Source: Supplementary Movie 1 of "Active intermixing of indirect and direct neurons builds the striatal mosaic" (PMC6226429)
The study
The authors examine how the two classes of striatal projection neurons, direct (dSPN) and indirect (iSPN), are specified and positioned in the developing mouse striatum, using reporter mice, conditional mutants of the transcription factor Ebf1 and live imaging of brain slices.

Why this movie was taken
It is part of the basic description of iSPN behaviour in tissue without Ebf1 deletion. It shows an acute coronal slice (cut at 350 µm) from an E15.5 Drd2-EGFP mouse embryo, imaged within the striatum by two-photon microscopy at 37 °C. EGFP, shown in greyscale in a single panel, labels iSPN; dSPN are not labelled. Each frame is a flattened stack of 100 planes taken 1 µm apart, so cells at different depths overlap. Stacks were taken every 6 min for 240 min (41 frames). Drift was corrected before flattening, so the image borders may shift or tilt. No clock, scale bar or orientation label is visible in the frames supplied.

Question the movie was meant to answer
Do GFP-positive cells change position within the striatum over these four hours, and if so, how and in which directions?

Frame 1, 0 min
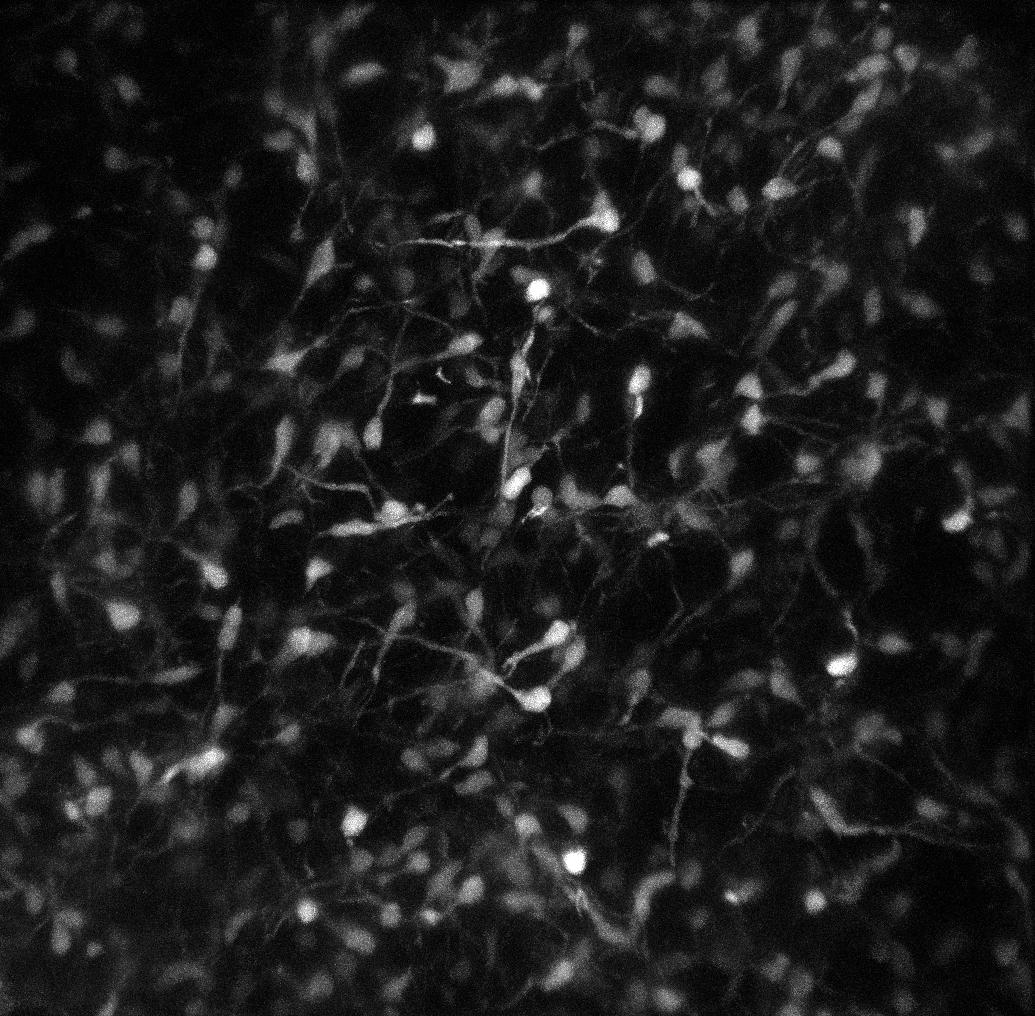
The cells being filmed are young indirect-pathway projection neurons (iSPN), reported by EGFP driven from Drd2 regulatory sequences, in a slice of embryonic striatum. Known from other work, striatal projection neurons are born in the germinal zone of the lateral ganglionic eminence, leave the cell cycle and migrate into the mantle, where iSPN and dSPN end up intermingled. A migrating neuron typically extends a leading process that explores the tissue, then pulls its nucleus and soma forward in steps, using microtubule- and actomyosin-based forces. The movie asks whether iSPN already inside the striatum still move, and whether they share a direction.

At the start, the labelled neurons are scattered through the tissue without forming a layer or stream. The dark spaces between them must hold unlabelled tissue, probably including dSPN and axon bundles. Many somata are spindle- or teardrop-shaped and taper into one long process, sometimes branched, as expected of migrating neurons, although early axons or dendrites could look similar. These processes point in many directions, which hints at multidirectional exploration rather than one radial flow. A few very bright, round cells show little or no process; they may be stationary, seen end-on or damaged by slicing. Movement itself cannot be judged from one time point.

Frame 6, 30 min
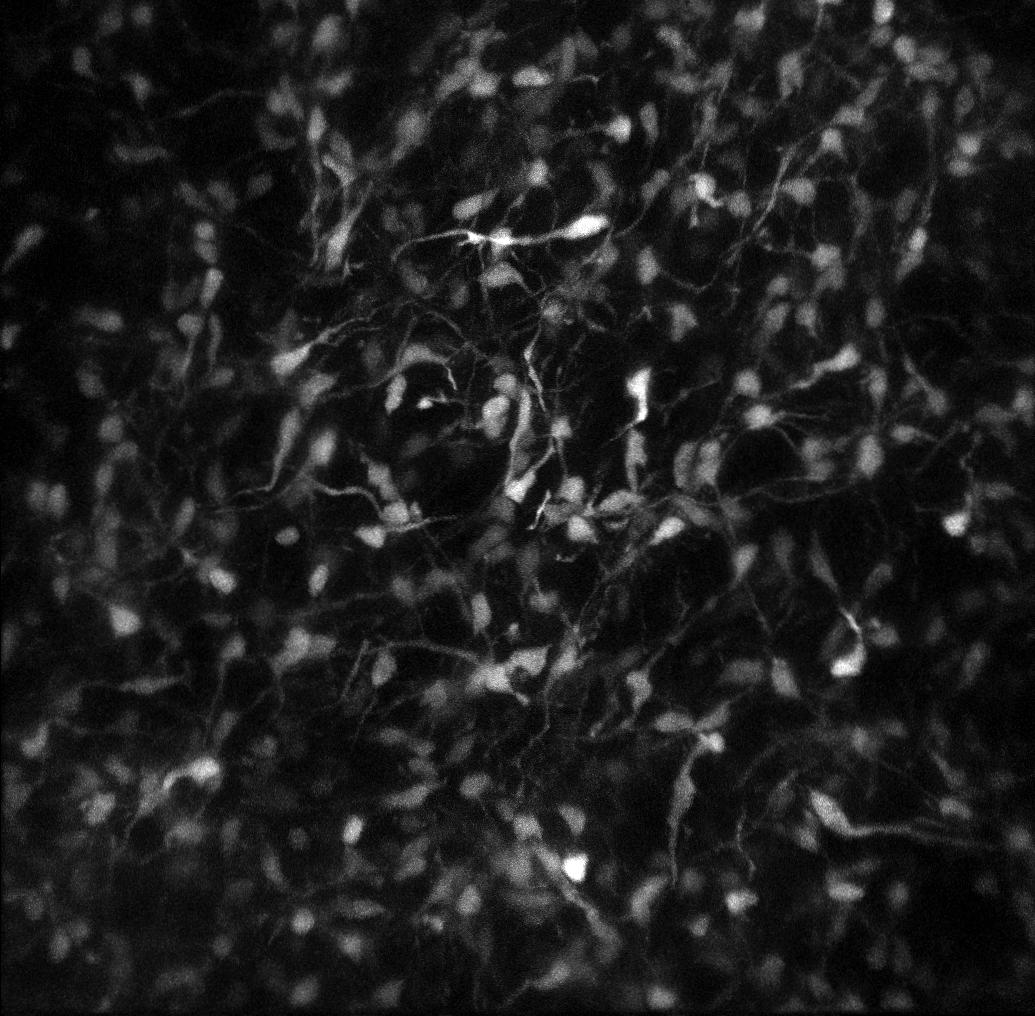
Some iSPN are now visibly migrating, and their somata follow their own processes rather than a common route. In the clearest example, two neighbouring cells near the middle of the imaged field have approached each other. One soma stretched and slid about a cell length or more into its long process, mostly in the last 10-15 minutes, while the other shifted earlier along its own, differently angled process. Such delayed, stretched advance fits nucleus and soma being drawn into a leading process, probably by microtubule pulling and actomyosin squeezing. The neuron with the longest bright process advanced only about half a soma length, mostly in the first 18 minutes, its soma narrowing to a spindle behind a persistent process, so exploration and translocation need not coincide.

Two of the brightest round cells shrank from view within 12-18 minutes, while another stayed put. Because other cells appeared meanwhile, a depth shift of the imaged volume is as plausible as cell death or migration.

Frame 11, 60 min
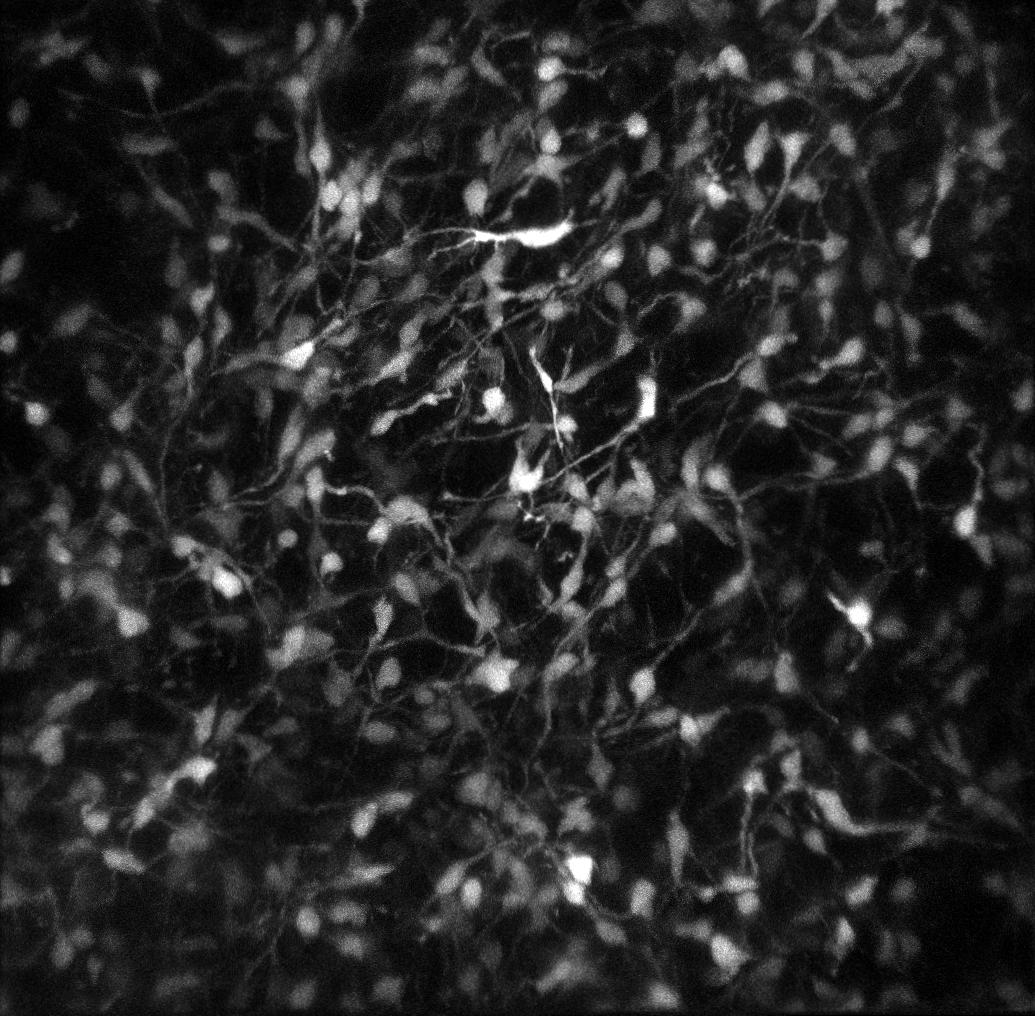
Several iSPN now show the stop-and-go migration cycle clearly, each following its own process. The neuron with the long bright process, which had barely advanced before, held its soma nearly still while its branched leading tip changed shape. Between about 48 and 60 minutes the soma stretched and slid toward the branches, leaving a tapered rear. A neuron on the far side of the field did the reverse in timing: its soma moved into its process mostly within the first 6-12 minutes, roughly at right angles to the first cell, then paused with a process still trailing behind. Such bursts fit nuclear pulling and rear contraction, although the motors are not labelled.

Near the centre, another iSPN appears to lengthen a thin process while its soma shifts little, so it is probably still exploring. A neuron with a long, thick process lower in the tissue stayed in place. More processes are visible overall, which may reflect a depth shift rather than new growth.

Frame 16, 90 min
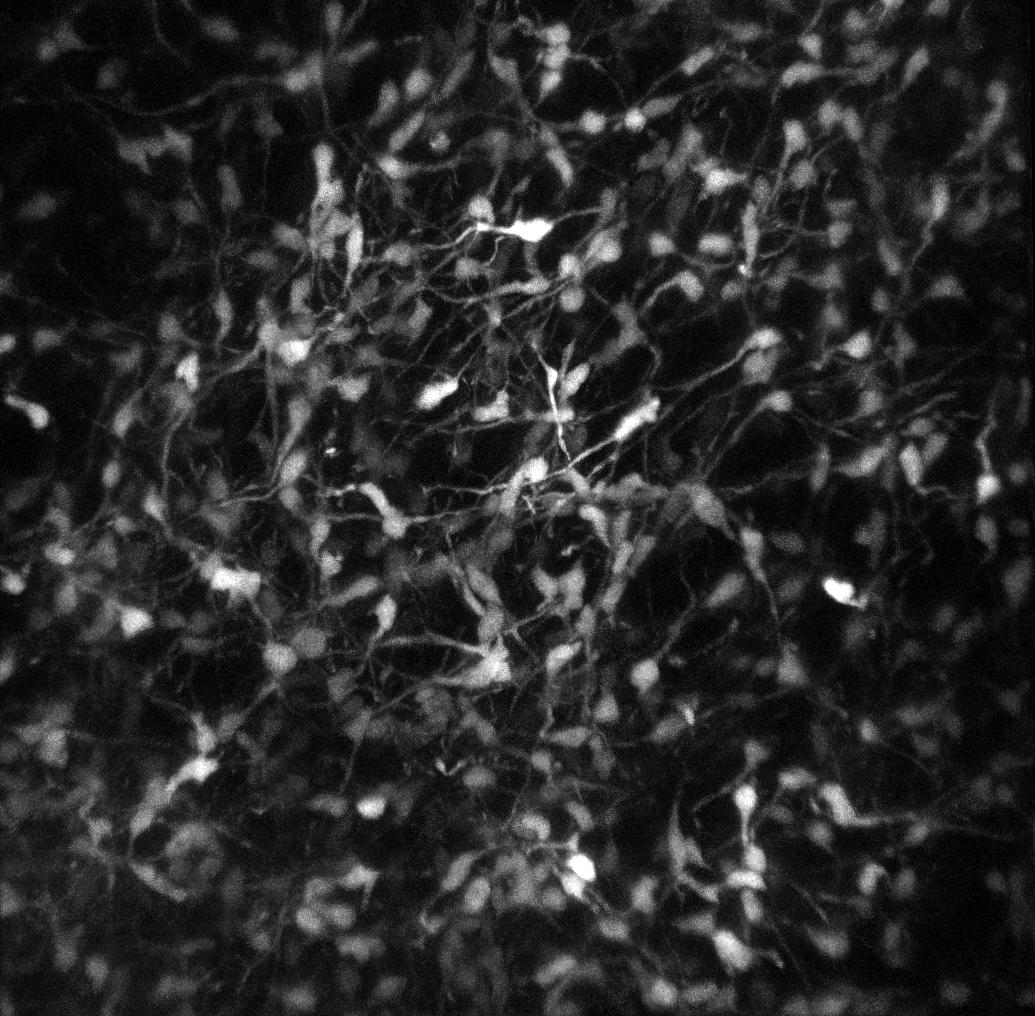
The iSPN continue to migrate in separate, unsynchronised steps. Near the centre, one neuron's process swelled well ahead of its soma; the gap then closed, and by 90 minutes a single compact body sat at the forward position, more than a cell length on, mostly within the last 12 minutes. In migrating cortical neurons such a swelling holds the centrosome and Golgi, and the stretched nucleus then moves into it (PMC5532600), which probably applies here, although two overlapping cells could mimic part of this. A neighbour swung its soma around a bend into its long process by about 72 minutes, heading roughly the opposite way, then barely advanced. A bright neuron to one side, at rest since its earlier step, lost most of its trailing process from view and kept its soma almost still until 84 minutes. It then jumped about one soma length in six minutes into the process ahead of it, roughly 80 degrees away from its previous heading, so one iSPN can change course between steps.

The neuron with the branched tip finished its advance by about 66 minutes. Its soma then rested while a side branch below the leading process became more prominent, probably renewed exploration. The cell with the thick process remains parked.

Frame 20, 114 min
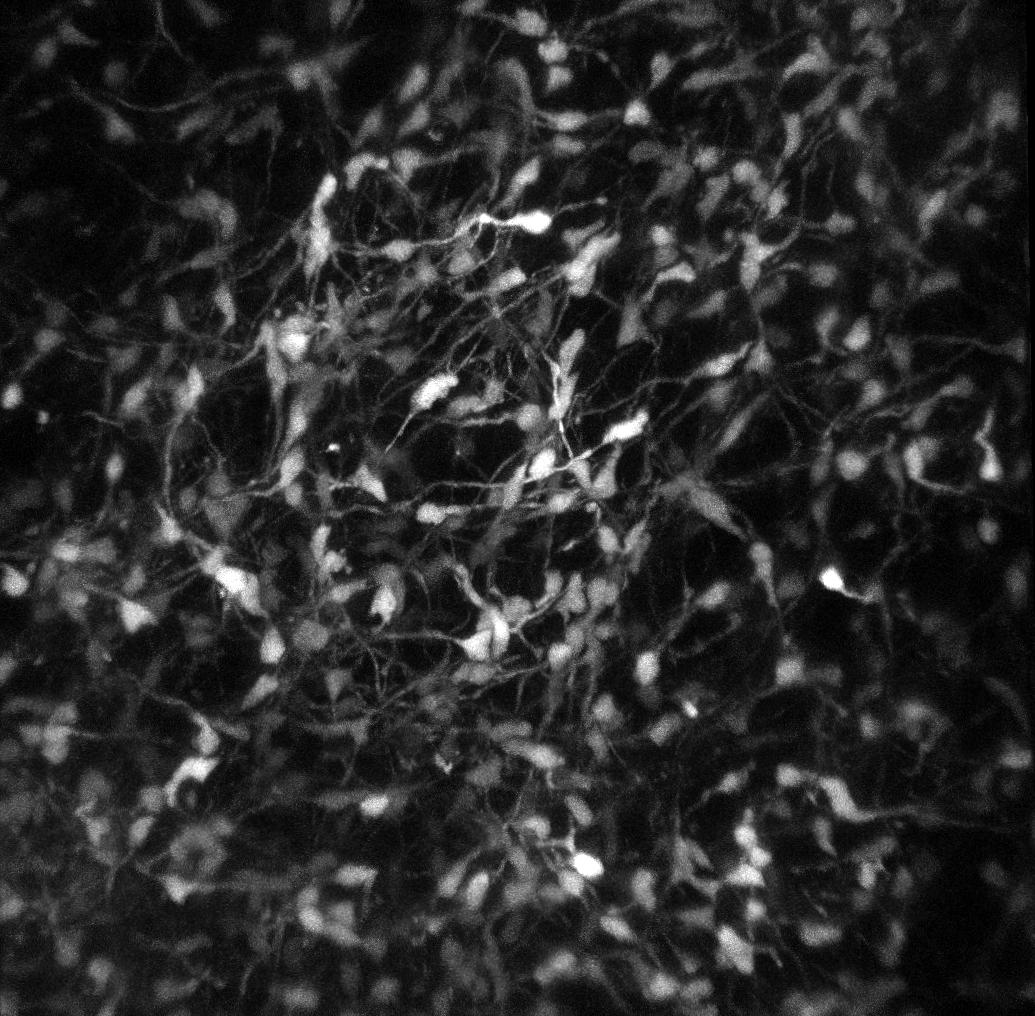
The iSPN are still migrating individually, and neighbours on one side of the field now share a heading while another neuron travels almost the opposite way. Near the centre, what looked like one bent cell at 90 minutes separates into two overlapping neurons, so apparent bends need caution in this flattened stack. One soma leaves along its process, covering more than a soma length, mostly in the first 12 minutes. Its partner stays nearby and becomes more triangular. On the other side of the centre, a rounded soma stretches into a spindle and glides more steadily into its long leading process, toward the first cell. Just beside it, a second round soma elongates at 96 minutes and shoots about two soma lengths along a parallel course by 102-108 minutes, one of the fastest steps so far. The two may follow the same local cue or substrate, but the opposing neuron argues against a single tissue-wide guidance direction; each is probably following its own stabilised process.

Other iSPN remain in the resting phase. The very bright neuron with branched processes barely moves its soma. Another bright soma also stays put while a thin process from it becomes clear, which is either process growth or better visibility of an existing one.

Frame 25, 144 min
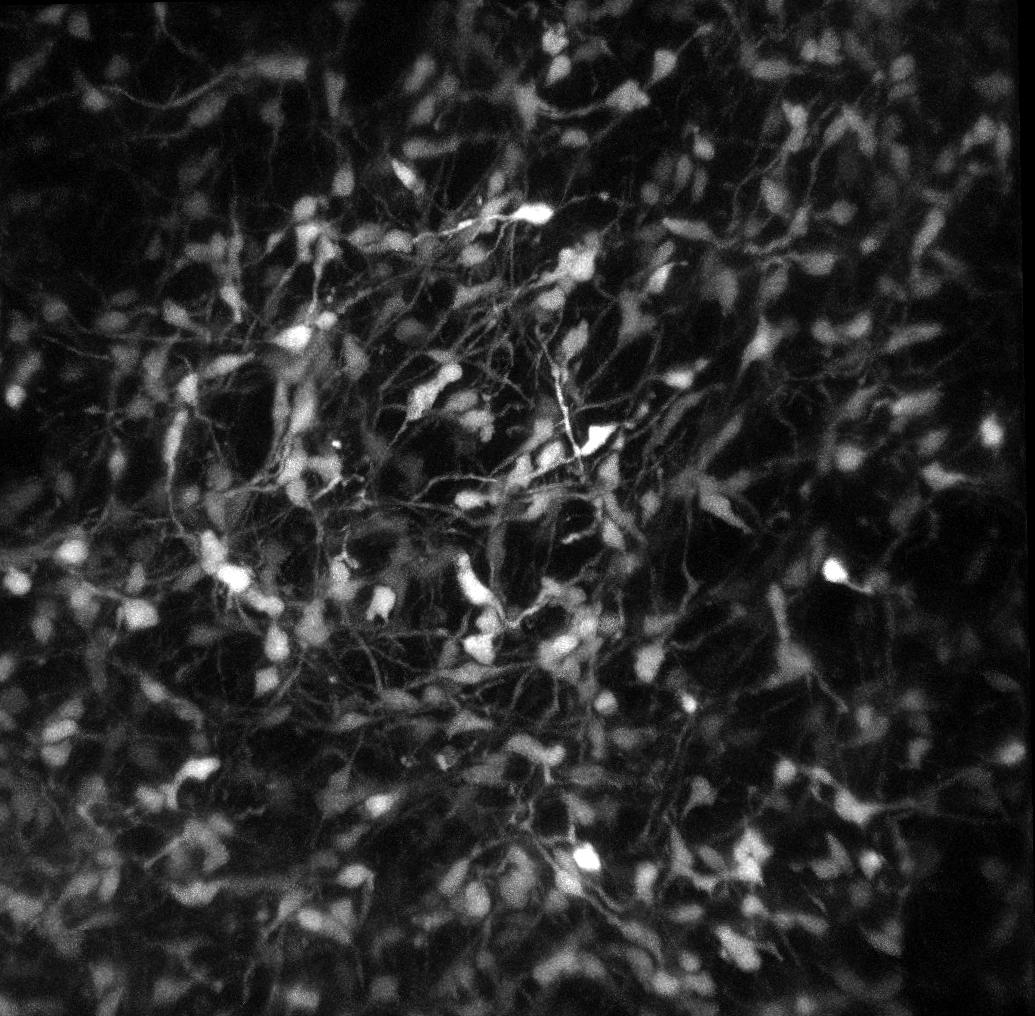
The iSPN keep migrating by nuclear advance along existing processes, and at least three cells now share a heading. Near the centre, the very bright spindle-shaped neuron drew its soma about one cell length toward the fork of its leading process, mostly between 120 and 132 minutes. It left a thin trailing tail, then rounded into a triangle at the fork. A steeply angled process meeting that fork stands out more continuously. It may be the branch the cell will follow, although a crossing process from another cell could look alike. Behind it, two more iSPN advanced roughly parallel, each by about a soma length or more and mainly between 126 and 144 minutes, one of them the neuron that had been gliding before.

A soma near the lower cluster breaks this pattern. It moved out of an overlapping pair into the process that rises from it, filling that process by about 126 minutes and travelling between one and two soma lengths while its neighbour stayed behind. Its path runs across the first cell's route, and it then paused. Another neuron only stretched into its process, probably preparing to translocate. The bright branched neuron remains parked while its processes change in prominence.

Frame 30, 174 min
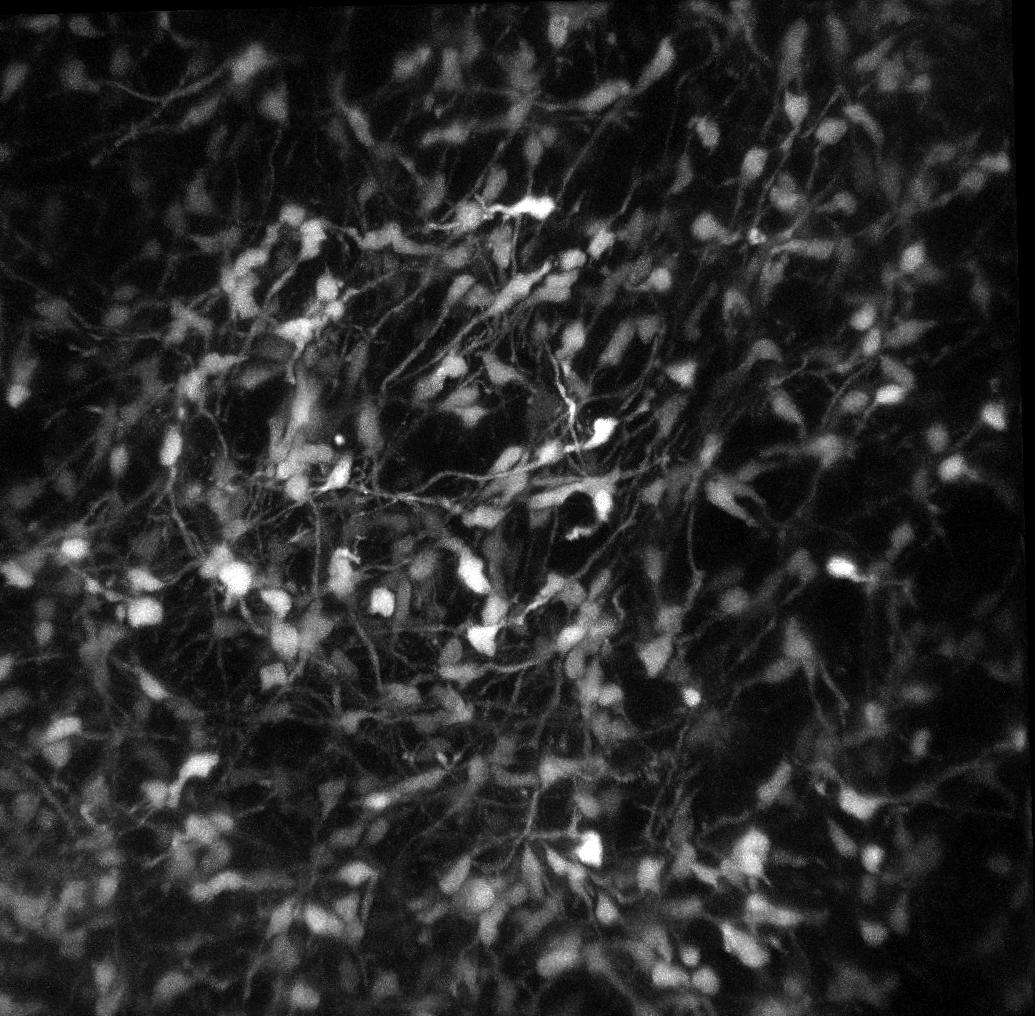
The iSPN are still moving one cell at a time, and the clearest traveller now leaves a cluster. Above the centre, overlapping somata separated between about 150 and 168 minutes. One became a spindle and slid one to two soma lengths by 174 minutes along an oblique path, toward a point where several long, thin processes already converge. These could be its own leading process or neighbours' processes. Near the edge of the imaged field, another soma advanced by up to about one soma length into its long process.

The bright neuron at the fork did not enter the steep branch, which weakens the earlier guess that this would be its route. Its soma curved and shifted slightly away while that process kinked. Such a pause may reflect competition between branches, or the process may belong to another cell.

The bright cell near the lower cluster stayed parked. Another soma stretched toward its process without travelling, probably under forward tension. Below the fork, a process with a hooked tip was already in view without a bright soma attached; between 150 and 162 minutes a bright soma, with a thin tail at first, filled its upper end. Migration into that process is the likelier reading, although a depth shift could contribute. A bright spindle elsewhere faded, by migration or a depth shift.

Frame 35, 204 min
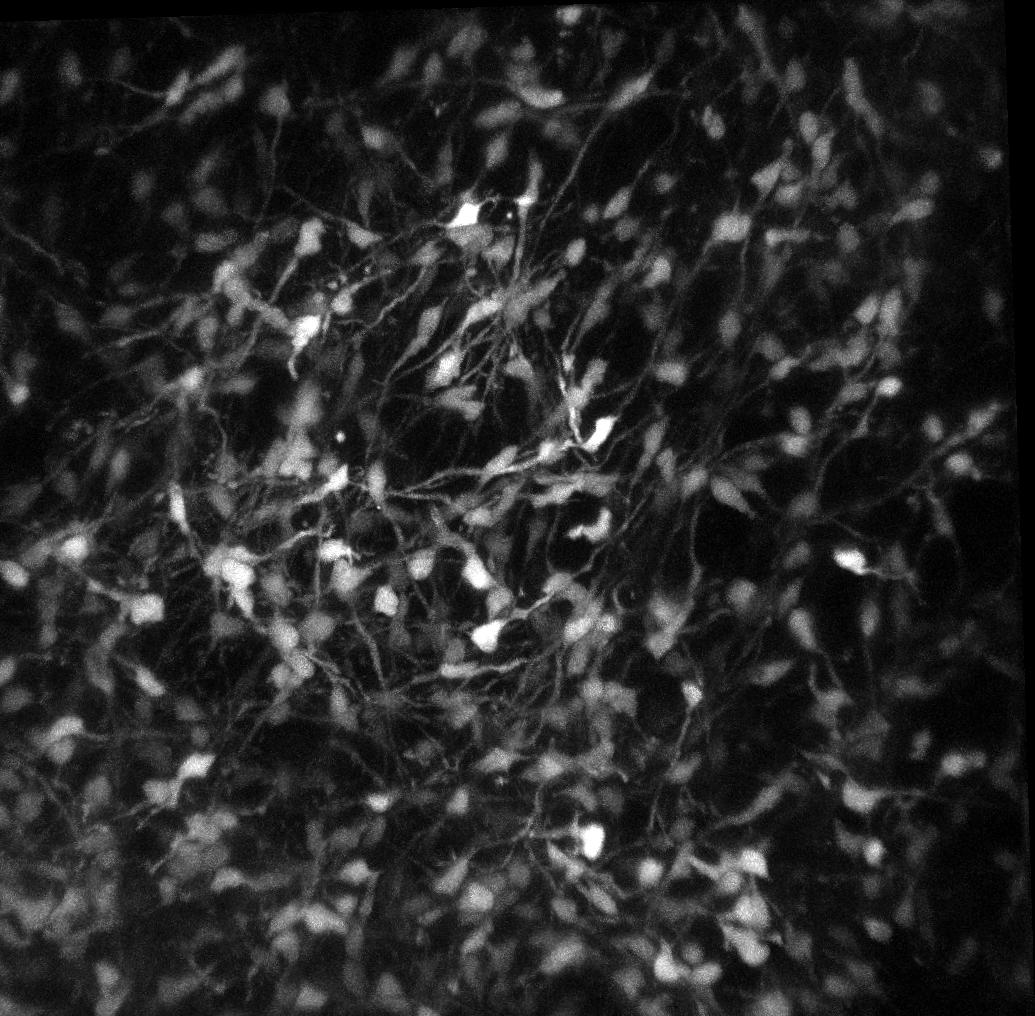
The iSPN are still advancing in individual bursts, and two fast ones head roughly at right angles to each other. The very bright neuron above the central cluster had held its soma almost still for nearly two hours. It stretched at 180 minutes, then drew its soma about two soma lengths into the process ahead of it by 192 minutes, continuing on its earlier heading. It left a thin trailing strand and then paused, as expected if rear contraction helps push the nucleus forward. To one side of the central cluster, another iSPN jumped one to two soma lengths down its long process almost entirely between 180 and 186 minutes, then also stopped.

The neuron with the hooked process moved its soma into the hook while the tip held its place, so it is clearly motile. Probably the curved tip is anchored and microtubules pull the nucleus around the bend.

The neuron at the fork briefly stretched but went nowhere, and the bright branched cell stayed parked. Above the centre, the soma that had left its cluster reached the point where thin processes converge and rounded up there at 180 minutes, then began to elongate again by about 198-204 minutes. The processes now seem to radiate from one group of somata, which may be overlapping cells at different depths.

